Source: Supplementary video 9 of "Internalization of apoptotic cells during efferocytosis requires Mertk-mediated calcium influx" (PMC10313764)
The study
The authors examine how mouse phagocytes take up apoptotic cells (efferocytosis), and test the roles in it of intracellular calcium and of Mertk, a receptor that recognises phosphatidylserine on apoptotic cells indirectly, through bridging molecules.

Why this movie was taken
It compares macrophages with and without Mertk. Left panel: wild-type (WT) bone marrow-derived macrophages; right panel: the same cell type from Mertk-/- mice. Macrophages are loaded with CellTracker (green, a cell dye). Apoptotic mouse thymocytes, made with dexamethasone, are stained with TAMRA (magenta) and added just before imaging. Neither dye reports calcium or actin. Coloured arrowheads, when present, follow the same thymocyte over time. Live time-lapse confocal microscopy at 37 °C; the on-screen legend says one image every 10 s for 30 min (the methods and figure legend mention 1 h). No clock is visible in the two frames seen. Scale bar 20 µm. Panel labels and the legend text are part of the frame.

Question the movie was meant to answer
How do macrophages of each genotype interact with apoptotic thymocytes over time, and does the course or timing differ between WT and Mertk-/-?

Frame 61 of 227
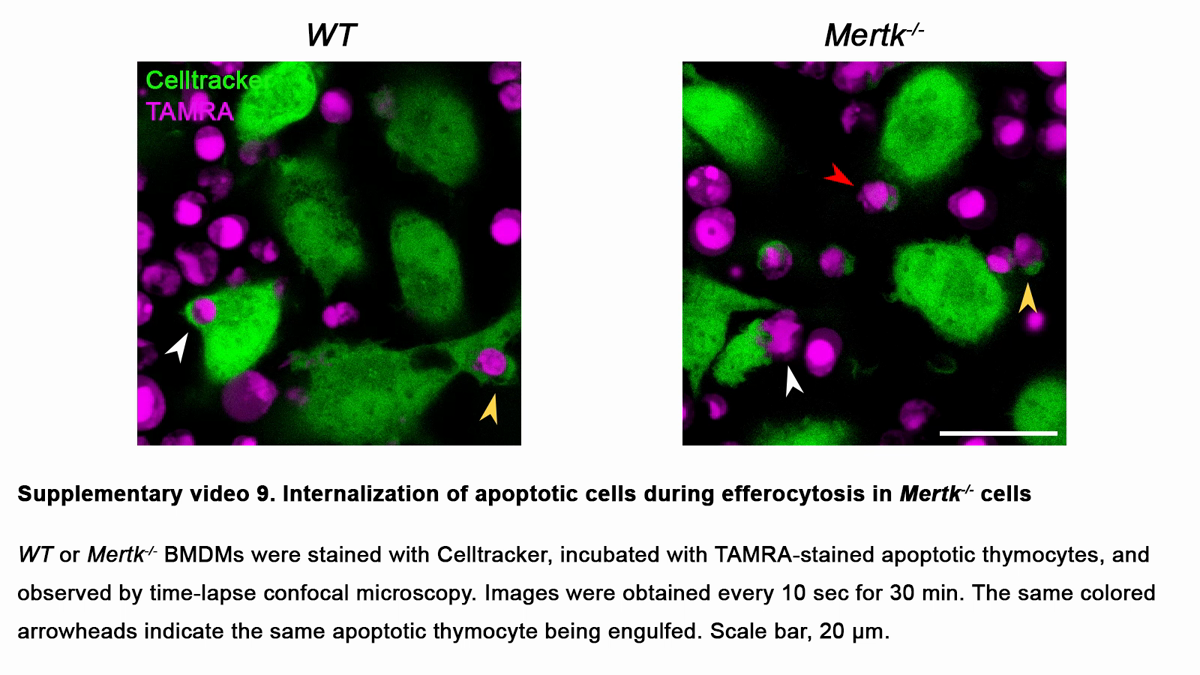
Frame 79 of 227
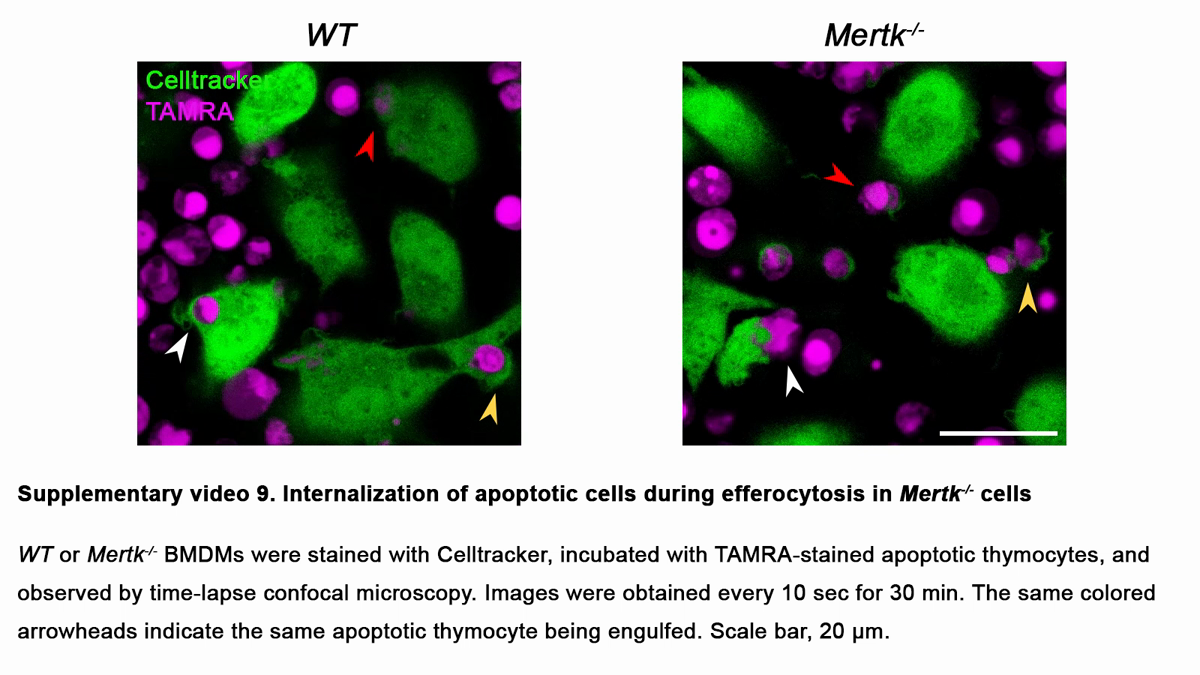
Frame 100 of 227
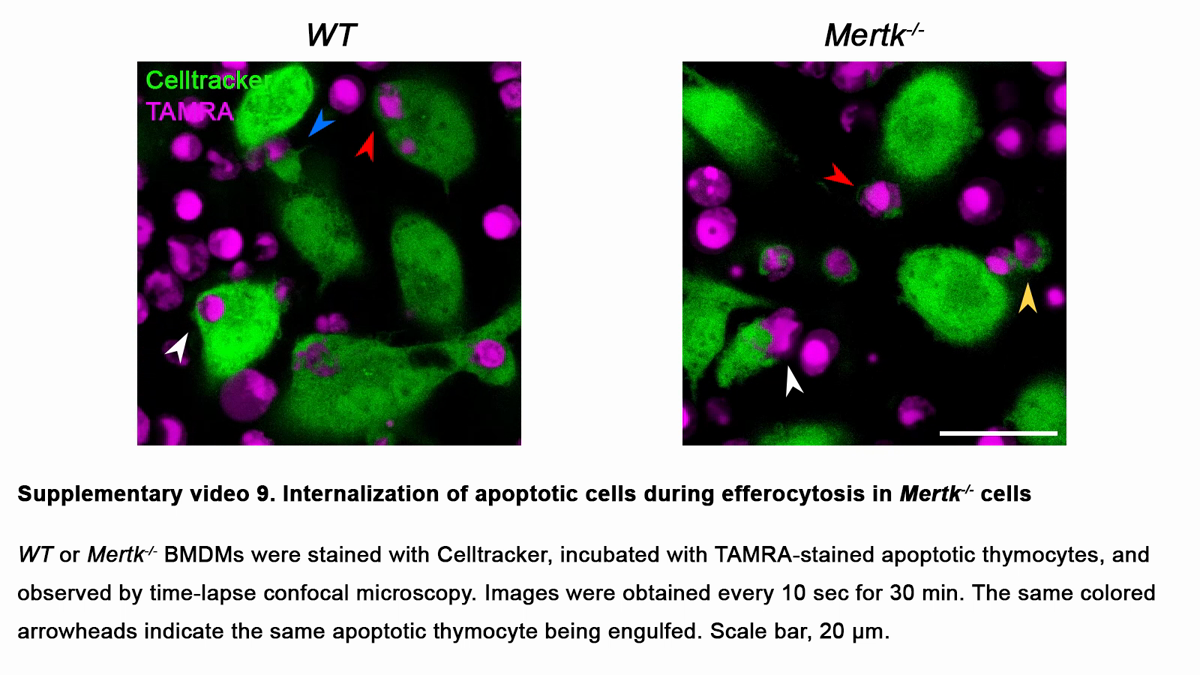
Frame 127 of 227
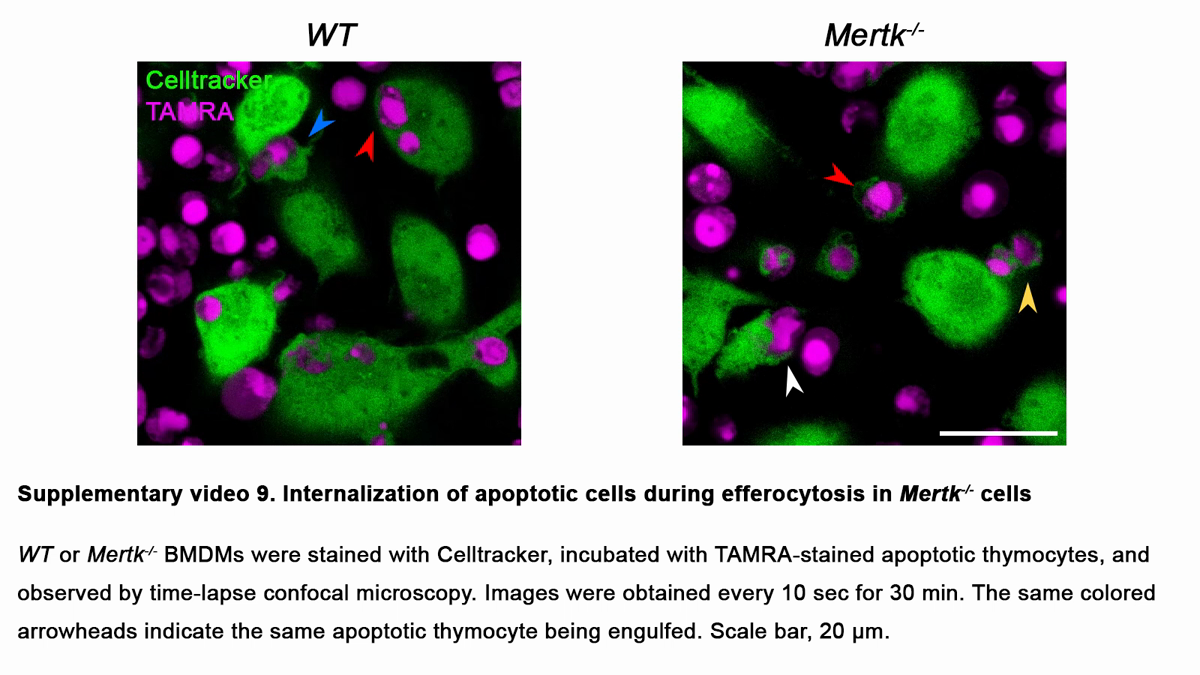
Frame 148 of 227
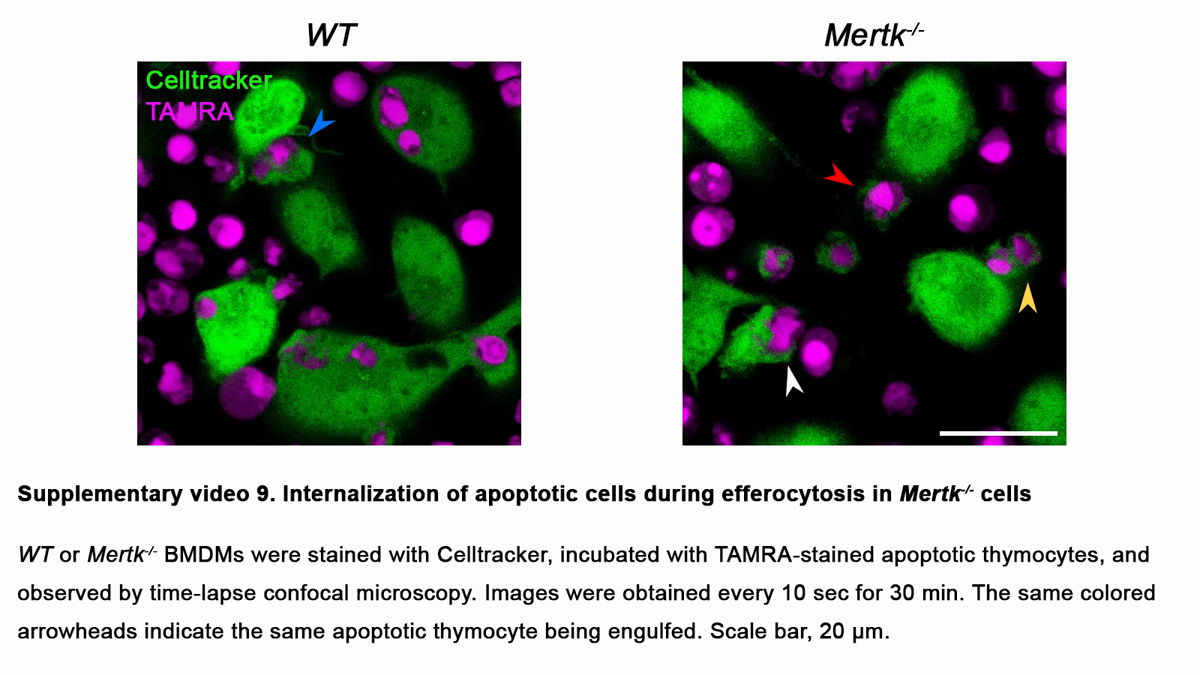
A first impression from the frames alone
Wrapped corpses come to lie inside WT cell outlines but stay peripheral in Mertk-/-, so wrapping and drawing-in may separate. Seen: several WT cargoes (the upper cell's pair, the fragmented body and the two-lobed body in the spread cell) come to lie within the macrophage outline, some without a clear side-on cup first. In Mertk-/-, the yellow- and red-marked corpses gain a thin rim yet still bulge beyond the main cell body at the end; the white-marked one is bordered by folds at the cell margin. Exceptions: the WT yellow corpse stays in a thin arm, and the WT ruffling cell's corpse ends at the edge. Inference: Mertk may support pulling the corpse inward, or uptake from the upper surface, as well as rim growth. Alternative: the Mertk-/- cups simply started later and had no time to be drawn in, or the cells differ in height.

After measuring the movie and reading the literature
Late, thin wrapping leaves corpses peripheral without Mertk
In this one movie, four dead cells held by macrophages lacking Mertk ended up less deeply surrounded than most of those in normal macrophages, but the gap was already there when wrapping finished and a single imaging plane cannot show whether Mertk is needed for a separate pulling-in step.

A macrophage eats a dying cell by growing a cup round it, closing the cup and bringing the parcel inward. The first reader saw that corpses end inside wild-type cells but stay as wrapped bumps at the edge of cells lacking Mertk, and proposed a separate drawing-in role for Mertk.

What cannot be tested comes first: there is no z-stack of this field, no membrane marker and only one Mertk movie.

The contrast is partly real. After I corrected an edge error that had hidden it in my first draft, 5 of 6 wild-type corpses ended more deeply surrounded than all 4 Mertk-/- corpses lying beside a cell body, one of them only narrowly. The sixth, the wild-type ruffling cell's corpse, ended below all four. The 6 against 4 comparison gives p = 0.11, and wild-type corpses that entered from the side, 3 against 4, give p = 0.63. Adding two Mertk-/- corpses with no cell body in plane gives p = 0.03. Corpses share cells, so these are only guides.

When does the gap arise? Three of 4 Mertk-/- corpses were already thinly surrounded at rim closure (0.33-0.37, against 0.67-0.78 in wild type). In the next 3 minutes, 3 of 4 gained as much as wild type. That favours late, thin cups over a stalled pull. All 4 Mertk-/- rims closed after the two wild-type rims that could be timed, two of them barely so. But rim growth from half to full was not slower, and lack of time is not a full answer: two Mertk-/- corpses had about 12 minutes after closure and ended at 0.57 and 0.62, whereas a wild-type corpse with similar time ended at 0.84. A wild-type corpse did deepen after closure, from 0.67 to 0.93.

Height is a further complication. Two of 6 wild-type corpses brightened in place inside the outline, so their wrapping was not seen in this plane. They cannot show drawing-in after wrapping.

The paper already reports delayed internalization and weaker phosphorylated myosin light chain in Mertk-/- cells (Fig 5). It draws closure and pulling as separate stages but times them together, and says its imaging cannot separate extension from closure. Loss of MRCKβ, which acts downstream of MerTK in retinal epithelium, leaves particles at the macrophage cortex in Fc-receptor uptake.

Seen: peripheral, later-closing corpses in one field. Untested: why. A distinct inward step for Mertk stays possible, at about 20%. Z-stacks timed from closure in many cells would decide.

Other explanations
1. Mertk has a separate role in drawing in after closure. For: Mertk-/- yellow and inner stay at 0.56-0.62 at 11 min against 0.84-0.94 in two WT corpses; yellow lags from the start; lower p-MLC round Mertk-/- targets (Fig 5H). Against: early gain matches WT in 3 of 4; inner reaches 0.84 at 3 min then falls; WT white falls to 0.44. About 20%.
2. Mertk favours entry from the upper surface. For: in-place arrival inside a cell seen in 2 of 6 WT and 0 of 6 Mertk-/- corpses. Against: few cells, no z; two Mertk-/- corpses gain rims with no cell body in plane, so off-plane contact also occurs there. About 8%.
3. Plane height, corpse size and cell shape alone. For: Mertk-/- corpses scored were larger (hand-set radius 2.2-4.0 against 1.8-3.0 µm); one Mertk-/- rim appears then vanishes. Against: the ordering holds at three green cut-offs. About 15%.
4. Focus drift or codec artefact: unlikely, about 2%; panel sharpness and area are stable.

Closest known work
Nearest: PMC10313764 (source, opened): same cells, delayed internalization in Mertk-/-, wrapping and pulling lumped. Left over: embedding measured from closure in 4 Mertk-/- and 3 WT corpses, too few to count as a result.
PMC9485704 (opened in passages): MRCKβ/myosin acts downstream of MerTK in retinal epithelium for cup formation, closure and internalization; in Fc-receptor macrophages its knockdown leaves internalized particles at the cortex. Same: uptake separated from inward transfer. Differs: MRCKβ rather than Mertk loss, IgG-coated yeast.
PMC4669813 (opened in passages): Mer mediates tethering and engulfment, separable by kinase need. Differs: no wrapping-versus-depth split in the passages read.
PMC7948798 (opened in passages): 3D imaging separates sinking from cup uptake. Differs: complement-opsonized red cells, CR3.
PMC13070255 (opened in passages): MERTK activates integrins for engulfment; no post-closure depth in the passages read.
PMC8394172 (abstract only): RPE lacking MerTK fails to form cups although Rac1 is activated.

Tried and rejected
First tracking lost the Mertk-/- yellow corpse and scored internal corpses poorly; replaced. A check mishandled directions outside the panel; my first-draft statements that no WT corpse deepens after closure and that final embedding overlaps fully came from that error and are withdrawn. 'Slow cup growth' is also withdrawn: half-to-full rim time is not longer in Mertk-/-. Automatic closure times for WT white, red, fragmented and two-lobed bodies are not true closures, since the corpse was not yet in focus; WT white is timed from f61, when it is in focus with a full rim. Mertk-/- yellow does not reach closure at cut-off 40. Seeds and radii set by hand; ±0.4 µm in radius keeps the half-to-full times and the signs of post-closure change for the four main Mertk-/- corpses. Net corpse displacements after closure were not corrected for cell movement. The second WT upper corpse is cut by the panel edge and unscored.

